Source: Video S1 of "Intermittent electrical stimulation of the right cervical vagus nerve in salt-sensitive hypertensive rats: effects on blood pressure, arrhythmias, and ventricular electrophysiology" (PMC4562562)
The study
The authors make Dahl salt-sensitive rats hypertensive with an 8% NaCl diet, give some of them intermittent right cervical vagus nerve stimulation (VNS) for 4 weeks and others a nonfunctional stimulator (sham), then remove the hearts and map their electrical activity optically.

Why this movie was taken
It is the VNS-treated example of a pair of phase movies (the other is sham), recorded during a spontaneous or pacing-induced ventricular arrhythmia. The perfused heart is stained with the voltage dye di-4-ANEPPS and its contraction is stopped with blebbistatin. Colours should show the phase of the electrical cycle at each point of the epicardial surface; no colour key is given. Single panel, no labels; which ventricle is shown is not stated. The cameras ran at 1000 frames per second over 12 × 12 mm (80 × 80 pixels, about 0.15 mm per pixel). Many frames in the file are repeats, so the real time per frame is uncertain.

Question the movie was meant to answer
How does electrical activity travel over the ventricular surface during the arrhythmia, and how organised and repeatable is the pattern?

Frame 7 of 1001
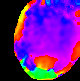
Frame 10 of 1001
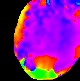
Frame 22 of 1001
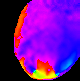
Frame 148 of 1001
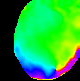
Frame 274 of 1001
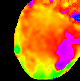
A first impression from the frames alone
The island and second convergence from the first frames return at the same place and stage in later cycles. Seen: the trapezoidal island bordering the apex at 7 to 29 reappears with similar outline at 289, 914 and 1000, and as a smaller bump at 571, 657 and 743, each time when the middle is near the same stage. A gap of differing phase separates it from the opposite rim, and phases crowd or converge near that gap at 22 to 29, 657, 743 to 745 and 1000. It is much less evident at 115 and 200. The notes attributed the early pattern mainly to start-of-record error and later patches to incidental noise. Inference: repeated place and stage suggest a real local delay or recovery difference that sometimes supports a second, opposite wave end, as in a transient figure-of-eight. Rim noise locked to low signal at that stage could also repeat. The colour-scale restart makes the outline look sharper than it is.

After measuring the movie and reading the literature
Strip near apex reaches resting phase early
In one rat heart in a steady fast rhythm, a small strip near the tip reached the resting stage early relative to its own activation in all nine beats measured, which makes its neighbour look like an island, but whether this is real recovery or a recording distortion cannot be told.

What cannot be tested comes first. The movie stores only colour, so signal strength, motion and action-potential duration are out of reach, and the sham movie is a different heart in fibrillation. Everything below concerns one heart and nine mid-record cycles.

This heart has a steady tachycardia of about 88 frames per cycle. One wave turns around a core right of the apex, detected in 77% of mid-record frames.

The reader saw a red trapezoid above the apex in the disturbed opening frames and again later. It does return: the lagging apical patch is present in 9 of 9 cycles, with a median overlap of 0.56. The contrasting strip on its left is strong in 4 of 9. The second convergence is rarer: away from the edge it occurs in 3 of 9.

The trapezoid is not a local delay. At upstroke, the most repeatable stage, the strip fires after it in 9 of 9 cycles, by 4.4 frames on average. The trapezoid is simply the late end of the main wave. What is unusual is the strip: it reaches the resting stage early relative to its own upstroke. In its core this holds in 9 of 9 cycles, by 0.7 to 12.6 frames (p=0.004), and in 8 of 9 if the last rather than the nearest crossing is used. The wider strip gives 8 of 9. The shift is largest in this area among 140 overlapping patches, although 44 of them share its direction. So the reader's 'recovery difference' is supported as a measured difference in stage timing; its cause is not established.

I first put it down to unreliable phase, because pooled jitter in the strip is high (0.26 rad). A direct test went against that: jitter is high in only 2-3 cycles, and the shift is also there in the quiet ones, without correlation (rho -0.3). Random noise alone is therefore unlikely. Two causes stay open. One is a systematic distortion of the recovery signal; residual motion is known to do this while sparing upstrokes (PMC10952556). The other is truly early recovery. Toy models of either produce a lead, and neither matched all features. I give 50% and 40%.

The extra wave ends coincide with the 3 noisy cycles, last at most 13 frames away from the edge, come in pairs roughly 1 mm apart and go as one front crosses. I do not read them as a figure-of-eight.

The paper does not discuss this; Fig 7C includes a small apical bump. What remains as new is one instance in one movie.

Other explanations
B. Real locally early recovery (shorter action potential) in the gap, about 40%. For: 9 of 9 cycles in the core, 8 of 9 in the wider strip; local maximum of the muscle; not tied to jitter; simulated early recovery also makes the gap lead. Against: simulated early recovery gives no singularities or jitter peak, so 3 of 9 cycles need something more; 44 of 140 patches show a same-sign shift in at least 8 of 9 cycles, so direction alone is not specific, only its size; one cycle is near zero (0.7, or -2.6 with last crossing).
C. Random rim noise alone as the cause of the whole pattern, about 7%. For: 3 of 9 cycles have noisy phase and only these have deep pairs; resting-stage pattern less repeatable (r 0.55 against 0.81 at upstroke). Against: the 9 of 9 shift.
D. Real conduction delay in the island, about 2%: against, island earlier than gap at upstroke in 9 of 9.
E. Figure-of-eight with a real second wave end, about 1%: against, pairs in 3 of 9 cycles only, <=13 frames, partners roughly 1 mm apart, one front across the apex at 763-773; net charge at depth >=3 px zero in 487 of 501 frames, though at depth >=2 px it is non-zero in 75 of 501.
Start-of-record error alone is excluded by recurrence, but phase runs backwards in frames 1-12, so the first frames are not evidence.

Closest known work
Nearest: PMC10952556 (opened). Same: recovery and baseline of optical signals distorted while the upstroke is spared. Differs: contracting hearts, no stage-locked apical strip.
PMC13705599 (opened): false extra wave ends from standard singularity detection, including rat VF; differs in rhythm and cause (phase defects, mainly block).
PMC8494009 (opened): false singularities at conduction-block lines, simulated.
PMC7386053 (opened): detectors disagree; human atria.
PMC4873636 (opened): VNS in healthy rats, shorter APD, no such feature in passages read.
Left as new: only the instance, a small strip with an early resting stage in one VT movie.

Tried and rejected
Changed after a further test: my first reading, that the strip is mainly unreliable phase, predicted the shift would follow jitter; it does not, so I dropped 'artefact' and lowered that probability. Nearest-crossing bias was tested with first and last crossings: the wider strip stays 8 of 9, the core 8-9 of 9. In the wider strip the crossing-free phase contrast is 8 of 9 but p=0.098, with one cycle at -0.67 rad. Apex also shifts, in the opposite direction. Surrogates are illustrative: none matched both lead and jitter. Positive control for singularities: main core in 77% of mid-record frames. 5x5 loops inflate counts. Only every second frame was decoded.

